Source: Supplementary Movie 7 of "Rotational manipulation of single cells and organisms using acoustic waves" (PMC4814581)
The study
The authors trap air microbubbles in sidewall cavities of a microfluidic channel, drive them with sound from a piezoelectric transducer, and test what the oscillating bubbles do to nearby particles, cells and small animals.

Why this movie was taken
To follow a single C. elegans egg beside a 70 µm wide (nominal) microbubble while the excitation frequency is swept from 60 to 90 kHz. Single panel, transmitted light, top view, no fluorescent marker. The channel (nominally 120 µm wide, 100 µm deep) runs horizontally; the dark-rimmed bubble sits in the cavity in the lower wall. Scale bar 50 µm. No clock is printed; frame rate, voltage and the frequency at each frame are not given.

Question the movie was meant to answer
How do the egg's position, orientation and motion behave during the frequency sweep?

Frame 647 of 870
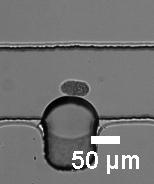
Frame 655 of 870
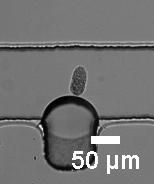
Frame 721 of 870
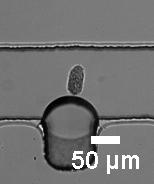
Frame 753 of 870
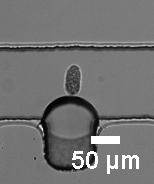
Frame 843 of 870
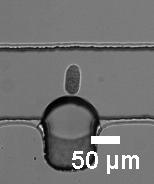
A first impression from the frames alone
Pole-on egg spins about an axis that points at the bubble, which needs a swirling flow and not just paired in-plane vortices. Seen: the egg keeps one pole at the gas surface and its length near 50 µm. The nub and granule pattern alternate sides, so it turns about its own nearly radial long axis. Established: streaming that is mirror-symmetric about the plane containing the spin axis gives no net torque about that axis. Inference: the bubble probably has a swirl component around its crown, for example two surface modes oscillating out of phase, or a broken top-bottom symmetry in the 100 µm deep channel. The earlier roll and tumble can be driven by shear alongside the bubble, so this is a different kind of torque. A stable upright pose is itself notable, because this elongated body lay flank-on at the crown earlier in the same movie.

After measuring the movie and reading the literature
Worm egg standing on a bubble spins upright
In this one movie, a worm egg held by sound against an air bubble stands on one end and spins like a top about a line pointing at the bubble; the source paper already marks this spin but does not explain what drives it.

What drives this spin was not tested and cannot be from a top view without tracers, depth or frequency. What is seen is one egg at one bubble. From frame 655 it stands with a pole at the bubble crown, 48-50 µm along the bubble radius and about 26 µm across, and it makes full turns. Its granule pattern returns after about 16 file frames, and halfway through it matches its own mirror image (r=0.50) rather than itself (-0.13), as a see-through body turned by half must; the sign of rocking is absent. Frame by frame, 36 of 40 frames in 685-763 show this, against at most 15 of 40 in 200 time-shuffles.

Its rate is less certain. The recurrence fit suggests slowing from 665 to 757, while texture smears steadily more across the axis than along it. Alternate frames are missing, so the later speed-up is likely but not shown, and the sense of turning is unknown.

The spin is already in the paper. Supplementary Figure 4 draws the rotation axis along the upright egg, and Supplementary Note 1 links axis changes to bubble harmonics. The text describes only in-plane (z) and out-of-plane (x) rotation, so the radial axis is drawn but unexplained.

The interpretation is half right. An egg exactly on the mirror planes of paired vortices would feel no torque about the bubble radius, so a symmetry is probably broken. A swirl around the crown is one way. But the egg starts off to the right, its depth is unknown, and the paper reports a top-bottom asymmetric bubble, so ordinary vortices sampled off both planes could do it. Smear is greatest when the egg is most centred, which favours swirl, yet frequency was changing. Published streaming images show paired vortices, but not within this frequency range or in depth. A direct acoustic torque on the egg is also open.

The claim that the earlier tumble is a different kind of torque is not supported. In frames 389-651 radial extent stays at or below 32 µm in 134 of 135 frames while tangential extent dips 15 times, so the egg already swings about a roughly radial axis, as the paper's arrow indicates. But full turns there are unproven: my mirror test went the wrong way in 11 of 13, 12 of 12 and 9 of 11 comparisons, and 5 of the last 6 dips are shallow.

None of 4 other movies opened has a comparable body. The nearest other device, vibrating pillars with a net vortex, is a different geometry.

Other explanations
1) Crown-centred swirl (out-of-phase or rotating surface modes), 0.3. For: spin persists as the egg centres. Against: published tracer images at 20.5, 50.4 and 94.4 kHz show paired vortices that look near mirror-symmetric in top view; none is inside 60-90 kHz and none shows depth, so this is weak.
2) Off-plane egg in ordinary vortices, 0.45. For: initial offset, known bubble asymmetry. Against: offset shrinks while smear grows.
3) Acoustic viscous or near-boundary torque on the egg itself, 0.15. No measurement for or against.
4) Rocking of the upright egg: excluded for 685-763.
5) Artefact. No near-identical consecutive decoded frames; empty-fluid control near 0; along-axis texture mostly kept (8.8 to about 7.3) while across-axis texture is lost (9.2 to 3.5), against plain defocus.
6) Earlier tumble as a different kind of torque (first reader). Not supported, but not refuted. For a shared axis: extents above, the paper's near-radial tumble arrow, and the extent-angle loop runs the same way in 13 of 14 turns, so the path is not simply retraced. Against full propeller turns: mirror test fails (unmirrored match higher in 11 of 13 one-turn, 12 of 12 two-turn and 9 of 11 three-turn comparisons), and 5 of the last 6 minima reach only 40-44 µm. That mirror test takes the maximum over frame pairs in a patch that may include rim and background shading, and the egg may also roll, so it is a weak test; it still did not give the result a half-turn predicts.

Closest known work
Nearest: PMC4814581 (opened), the source: same egg, same spin, axis arrow drawn. Left as new: only the mirror-image proof of full turns and the open question of what breaks the symmetry.
PMC12471655 (passages opened): micropillars vibrating with a pi/2 phase difference make a net vortex and spin particles; like the two-mode idea, but a solid pillar.
PMC8295982 (passages opened): embedded microbubbles rotate HeLa cells about x; not radial.
PMC8110787 (passages opened): microbubbles rotate pollen and C. elegans out of plane, specimen turned about its long axis; wall-parallel in the layout described.
PMC6265899 (passages opened): oscillating solid sidewall structures rotate oocytes and diatoms, up to about 1800 rpm.
Other search hits were seen as titles and openings only.

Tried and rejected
Nub tracking by edges: noise level. Cross-correlation for sense of rotation: no preferred direction. First straightening was contaminated by the bubble rim; replaced. Recurrence control on the earlier roll was weak at 299-345, with peaks near 22 and 38 frames at 345-387; not used as proof. Mirror test on the tumble came out against full turns, so my earlier statement that the tumble is a propeller turn that contradicts the first reader is withdrawn and narrowed. End-to-end darkness asymmetry in the tumble changes sign at many but not all successive maxima; not used. Claim of steady acceleration withdrawn because the two rate measures disagree.

